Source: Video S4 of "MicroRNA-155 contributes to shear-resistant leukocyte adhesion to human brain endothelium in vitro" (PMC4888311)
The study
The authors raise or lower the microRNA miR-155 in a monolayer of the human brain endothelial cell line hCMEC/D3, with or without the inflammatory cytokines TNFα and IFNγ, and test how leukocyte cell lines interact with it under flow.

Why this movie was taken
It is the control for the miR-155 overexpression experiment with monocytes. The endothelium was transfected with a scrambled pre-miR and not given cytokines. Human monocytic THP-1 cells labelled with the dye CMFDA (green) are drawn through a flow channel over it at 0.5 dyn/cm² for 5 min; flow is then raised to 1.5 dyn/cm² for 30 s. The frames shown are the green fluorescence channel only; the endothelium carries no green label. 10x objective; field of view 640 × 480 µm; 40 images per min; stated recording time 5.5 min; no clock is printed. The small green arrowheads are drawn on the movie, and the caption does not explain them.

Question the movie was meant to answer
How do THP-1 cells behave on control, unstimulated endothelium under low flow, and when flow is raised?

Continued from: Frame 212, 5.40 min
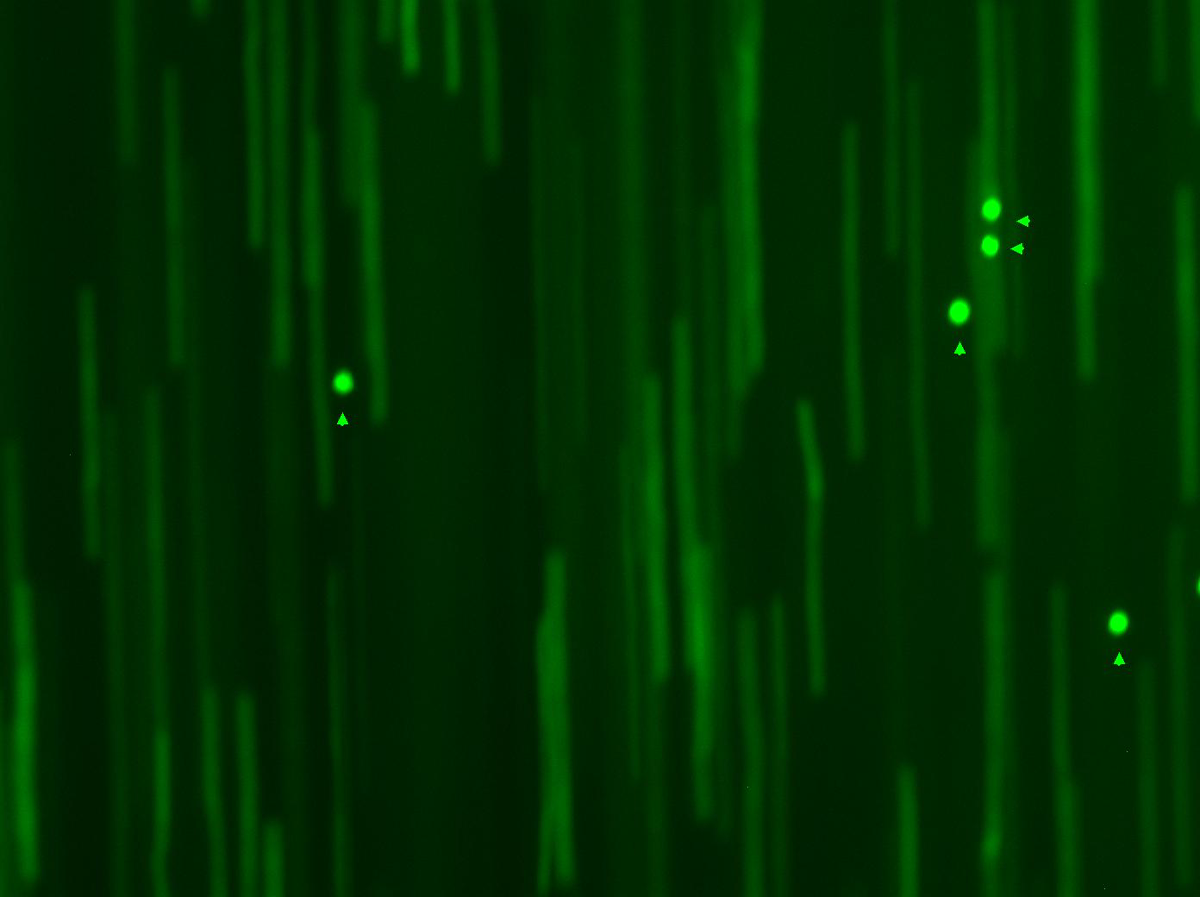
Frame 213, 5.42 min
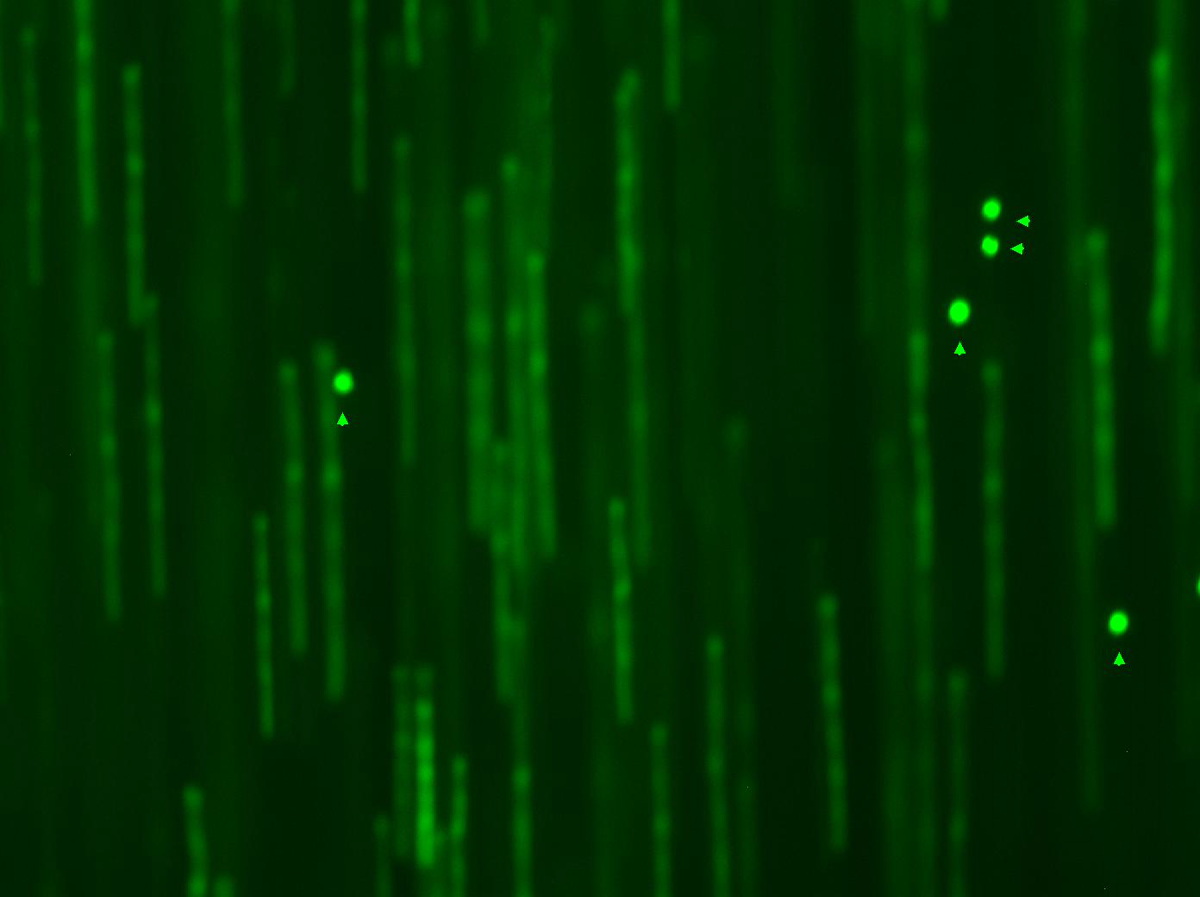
The endothelium's six captured monocytes are still holding as the flow turns pulsatile again. At 5.40 min the passing THP-1 cells left smooth tracks. One image later, nearly all the tracks are beaded, with knots mostly about 25–35 µm apart and some brighter than others, so each cell slowed and sped up several times within one exposure. Repeated tethering and release could bead one cell's track, but here many cells do it at once, including blurred ones probably too high to touch the wall. The pulses therefore come from the fluid, most likely the pump, and were not confined to the falter at 5.35–5.37 min.

None of the six shifts by a detectable amount, even as a track passes right beside the lone monocyte, so their bonds tolerate a fluctuating drag. Tracks are still only about 115–190 µm long, so there is no sustained threefold rise in shear. No passing cell arrests during these brief slowdowns.

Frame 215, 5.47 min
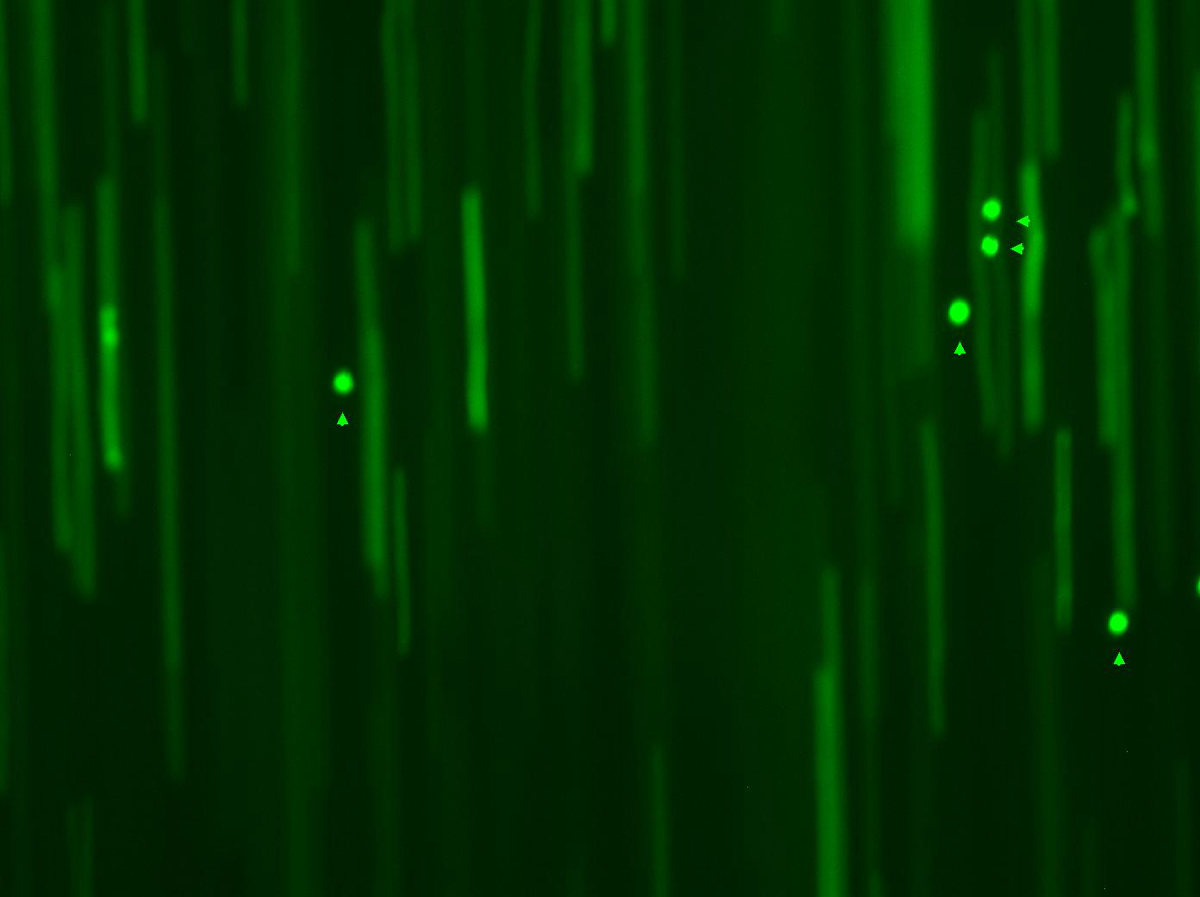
The endothelium keeps its six monocytes held, including the one at the field edge; none has moved detectably since 5.42 min. The flow pulsing has passed: most tracks are smooth again by 5.45 min. Their typical length, about 105–200 µm, still shows no general threefold increase, and the held cells have not dimmed as they would with a shorter exposure. The bonds have therefore not yet been challenged by a sustained 1.5 dyn/cm².

Weak tethering continues. Well upstream of the cell by the lowest arrowhead, a THP-1 cell at 5.45 min is compact and tailless, nearly still throughout that exposure, yet has left by 5.47 min. A track starting about 30 µm downstream and brightening near a sideways kink may be the same cell, released and briefly slowed again. Across the field, another track carries a bright knot, probably a momentary tether.

Unstimulated endothelium thus catches monocytes often but briefly and arrests few, perhaps because its integrin ligands are sparse; once arrested, these cells have held at low flow.

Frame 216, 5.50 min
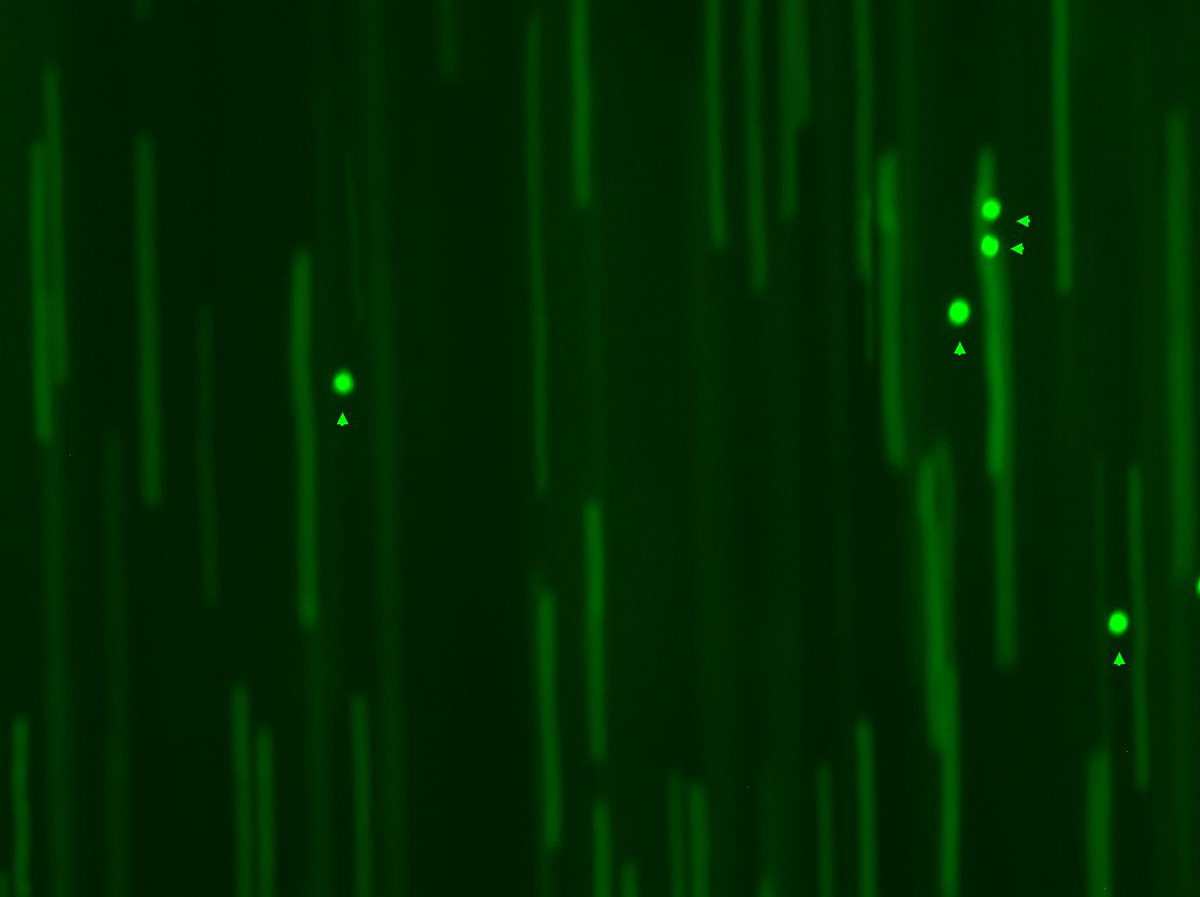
The endothelium's six captured monocytes hold to the last image. None, including the cell at the field edge, shifts detectably in 1.5 s. A THP-1 track, possibly two overlapping, begins just upstream of the pair, bows past both members and continues downstream. The pair neither moves nor keeps a visitor, so their bonds again tolerate a close pass or contact. No new compact cell appears, and the weak contacts at 5.47 min have left nothing attached.

Passing tracks are somewhat longer, mostly about 135–250 µm, but still within their earlier spread. In two companion recordings, a similar jolt is followed within seconds by a sudden change to dim streaks, many of which run most or all of the field, as faster flow should produce. Nothing like that appears here, and the held cells are no dimmer, so exposure was not shortened. The recording probably stops before flow rises, which leaves resistance to 1.5 dyn/cm² untested.

Basal endothelium thus arrested six monocytes here among a far larger passing stream. Sparse integrin ligands probably explain this, though this movie measures neither ligands nor miR-155.

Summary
Monocyte entry into the brain begins when flowing cells bind the vessel wall. Here unlabelled hCMEC/D3 endothelium, with scrambled pre-miR and no cytokine, met CMFDA-labelled THP-1 cells. The endothelium was empty at 0.00 min. Two stray cells crossed at 0.56–0.61 min without pausing. Faint, broad streaks from about 1.23 min were probably monocytes too high to bind; by 1.89 min slower, sharper tracks showed cells near the wall. The first monocyte arrested by 2.30 min and a neighbour joined it by 2.51. A third slowed from rolling to arrest by about 2.65. Capture stalled, then two more cells were held from 4.04–4.09 min and a sixth settled by about 4.6, after creeping. Far more cells passed or tethered for a few seconds at most. Flow faltered and pulsed at 5.35–5.42 min, yet all six remained at 5.50. Probably a few integrin bonds on sparse basal ligands balanced the drag, although no ligand was measured.

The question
The movie answers the low-flow part clearly for this field. Most THP-1 cells pass control endothelium without stopping, some tether briefly or roll (2.51, 3.22, 5.22 min), and six arrest, one only partly in view. Five lie beside arrowheads, which probably mark arrested cells. None of the six detached. In one companion field of cytokine-treated control endothelium, about 70 cells are in place at the same stage, so six is low.

The raised-flow part is not answered. All six survive the 5.35–5.42 min disturbance, but tracks never lengthen threefold, and the held cells do not dim, so a shorter exposure is not hiding the step. Two companion recordings change abruptly to dim, mostly field-length streaks within seconds of a similar disturbance; this one stops without doing so. Resistance to 1.5 dyn/cm² is therefore untested here. One field cannot show what miR-155 changes.

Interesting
1. Five of the six arrests lie in about one-fifth of the field's width, although passing tracks are spread almost evenly (18–22% per fifth). Some endothelial cells may carry more ligand, or transfection may be uneven. Confidence is low with six cells. Staining VCAM-1 and ICAM-1 after flow, with a labelled pre-miR, across many fields would test this.

2. Tracks kink repeatedly at one spot about 55 µm downstream of the sixth arrest (1.89, 2.15, 2.84, 4.14 and 5.07 min), starting before any cell was held. The recurrence is fairly sure; a raised endothelial cell or a body stuck to the monolayer is a guess. No cell arrested there, so shape alone does not seem to make a capture site. Phase contrast or confocal height maps, plus non-adhesive beads, would separate shape from adhesion.

3. Arrested monocytes stay compact for up to three minutes, and the lone one creeps about 4–5 µm downstream between 2.94 and 5.50 min. The pair moves 1 µm or less in that direction over the same time, so stage drift does not explain it. Bonds may turn over slowly without enough activation to spread, although slow movement of the endothelial cell beneath is possible. Integrin blockade, added chemokine and an endothelial reference label would test it.

